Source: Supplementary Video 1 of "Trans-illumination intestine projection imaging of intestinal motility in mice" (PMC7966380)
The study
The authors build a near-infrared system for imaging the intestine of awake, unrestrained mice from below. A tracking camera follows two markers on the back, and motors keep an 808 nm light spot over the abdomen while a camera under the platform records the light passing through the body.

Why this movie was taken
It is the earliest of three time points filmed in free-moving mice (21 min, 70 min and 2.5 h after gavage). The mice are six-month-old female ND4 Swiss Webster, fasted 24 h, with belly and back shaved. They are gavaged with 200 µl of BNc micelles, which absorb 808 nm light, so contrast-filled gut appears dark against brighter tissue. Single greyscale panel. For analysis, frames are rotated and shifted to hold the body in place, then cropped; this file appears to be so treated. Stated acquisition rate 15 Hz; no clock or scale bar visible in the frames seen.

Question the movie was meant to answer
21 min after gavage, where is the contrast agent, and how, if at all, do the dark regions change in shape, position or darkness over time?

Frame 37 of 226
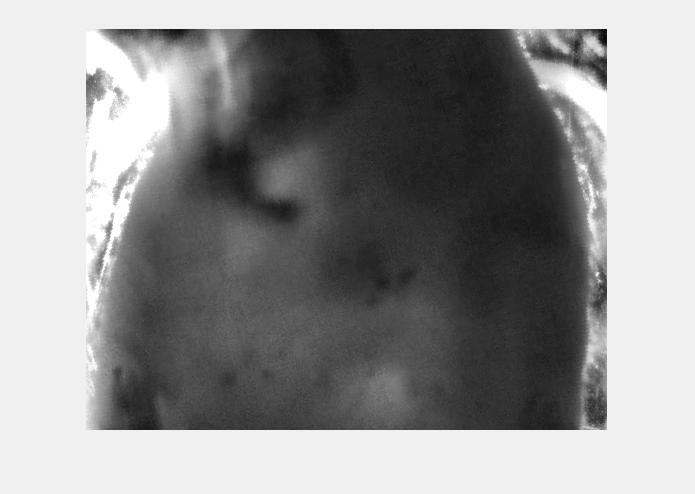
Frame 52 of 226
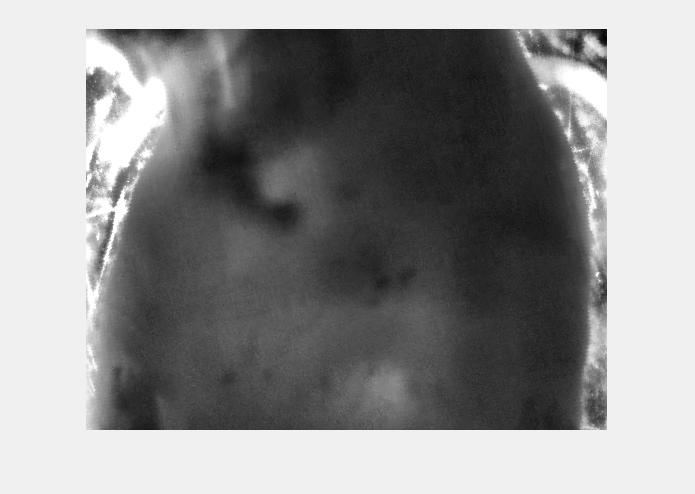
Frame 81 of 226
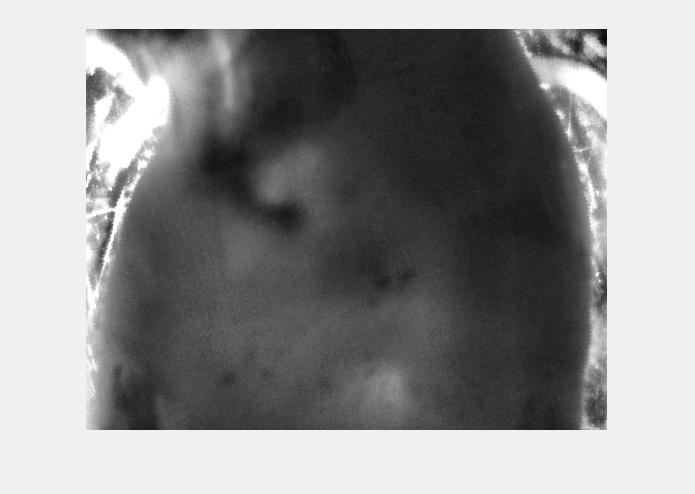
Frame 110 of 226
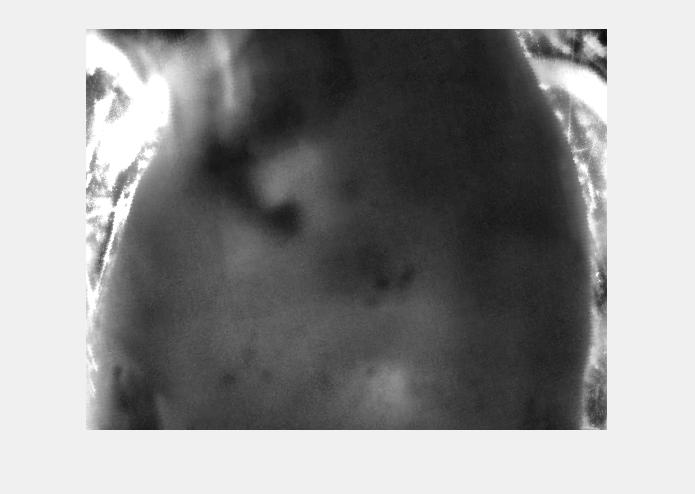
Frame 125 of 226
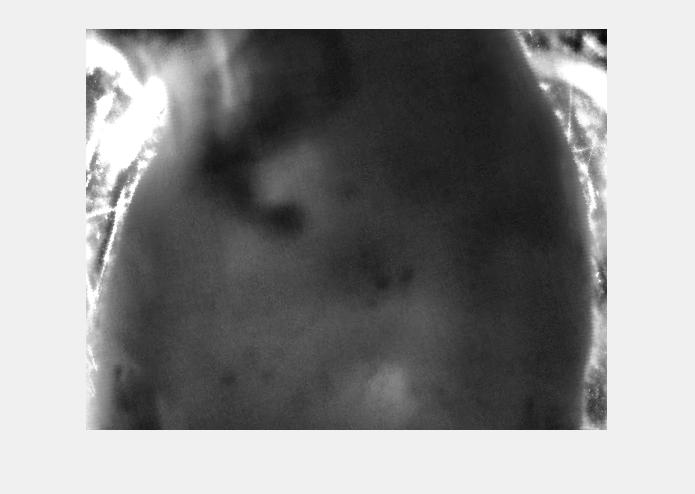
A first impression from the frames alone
Knob-and-hook rhythm of about 65 per minute, faster than the reported small-intestinal rate. Seen: the lower end alternates between a blunt knob and a slender hook, and matching shapes return about every 13-14 frames (about 0.9 s at the stated 15 Hz) while flanks and belly spots barely move. Known: the notes cite roughly 40 per minute for proximal small intestine in unanaesthetised mice and about 150 breaths per minute in conscious mice, so the rate matches neither. Inference: it could be an unusually fast slow-wave rhythm in fed proximal duodenum, or a timing error. The same frames played at about 9-10 Hz would give about 40 per minute, so the frame rate decides whether this is unusual.

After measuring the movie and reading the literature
Mouse duodenum squeezes about once a second
In one recording of an awake mouse 21 minutes after feeding a dark dye, the first stretch of gut to fill squeezes about 66 times a minute; the rhythm is real, but the source paper already plots this recording and shows about this rate for the duodenum.

Not testable here: raw timestamps, simultaneous breathing, electrical pacing and drug block. Frame rate and mechanism therefore stay inferred, and every count below is from one segment in one mouse.

Twenty-one minutes after gavage the contrast fills a short curved piece of gut beside the midline. The first reader saw its lower end alternate between a knob and a hook every 13-14 frames. That is correct. The end swells and thins frame by frame, with one dominant peak at 0.074 cycles per frame. Fourteen cycles were counted, mean 13.5 frames, SD 0.78. At 15 Hz this is 1.11 Hz, or 66 per minute. Width gives the same rate at 8 of 12 sampled positions; the upper neck does not carry it clearly. The spectral peak beats a red-noise null only narrowly, so the case rests on regular cycles, ordered phase and absence elsewhere.

It is not body motion. None of seven control traces (brightness, flank edges, belly spots) shows an excess at this rate, whereas the knob shows 26 times its neighbouring power. Faster peaks near 3.1-3.5 Hz in the later movies are plausibly breathing. One-in-three locking is not directly testable, but the 2.5 h movie has the fast peak without a clear 1.1 Hz rhythm.

The event travels: the tip leads a point nearer the neck in 14 of 14 paired cycles, although one lag estimate failed at the search limit.

The suspected timing error is not supported. The paper's 30 s map of this video has a step at about 1.2 s; the file has it at frames 17-20, which agrees with 15 Hz. That step coincides with a body shift, so it serves as a time mark, not as filling. A wrong camera rate applied to both would escape.

Within the paper the rate is expected. Fig. 5c shows roughly 1.1 Hz for free-moving duodenum, n = 3, and about 0.7 Hz for jejunum. The 70 min movie has 0.79 Hz plus a weaker 1.10 Hz peak; the 2.5 h movie has 0.71 Hz with a nearly equal peak near 0.5 Hz. The text calls the 21 min pattern slow-wave peristalsis. The printed 0.772 Hz concerns later segmentation.

So the fast proximal rhythm stands; the surprise does not. The rate does exceed the roughly 40 per minute cited in PMC7817771, a difference the passages read do not discuss. Segment identity and slow-wave drive are inferred. Wave direction relative to the stomach is an open, weak lead. This is a real, ordinary result already plotted by its authors.

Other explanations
1) Timing error (true rate about 9-10 Hz): 7%. For: no clock in the file; it would give about 40/min, the cited value. Against: the paper's 30 s Fig. 2b map has a step at about 1.2 s, and the same step is at frames 17-20 of the file, 1.1-1.3 s at 15 Hz; its bands are about 0.93 s apart by eye, against 0.90 s from the file. Figure and file share a time base, but a wrong camera rate applied to both would escape this test. The figure was read by eye, not digitised. 2) Breathing: 2%. The 70 min and 2.5 h movies have peaks near 3.1-3.5 Hz, plausibly breathing, about three times the knob rate, so one-in-three locking must be considered; the 2.5 h movie has the fast peak without a 1.1 Hz rhythm, and flanks here lack the knob peak. No breathing trace exists. 3) Registration jitter or light flicker: under 1%; 7 of 7 control traces lack the peak. 4) Random wander of a red-noise trace: under 1%. The spectral test alone passes only narrowly; the regular cycles and ordered phase along the gut carry the case.

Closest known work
PMC7966380 (source; opened): same video plotted, and the same rate shown for free-moving duodenum; new here is only the number for this one movie and the control traces. PMC7817771 (opened, passages): ex vivo whole mouse intestine 36.7 +/- 2.7 per min averaged over the intestine, and cites about 40/min in vivo in proximal small intestine of unanaesthetised mice (Der-Silaphet 1998, not opened); same slow-wave-rate propagating contractions, lower rate. PMC10703907 (mouse peristalsis tracking; abstract only): contraction phases, no matching rate in the opening shown. PMC4740389 (ICC oscillator model; abstract only): frequency gradient.

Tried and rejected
Registration, lighting, flank motion and repeated frames as sources of the rhythm. A 7.5-10 Hz time base, against Fig. 2b. The first per-pixel spectrum ran out of memory and was rerun at lower resolution. Searches for in vivo mouse duodenal rate and backward peristalsis found no closer open paper. The rhythm was not claimed for the upper neck. In the 70 min movie, the pixel with most power in the 1.0-1.2 Hz band is itself dominated by 0.78 Hz, so the band-power map was not used as evidence of a separate rhythm; the distinct 1.10 Hz peak was.

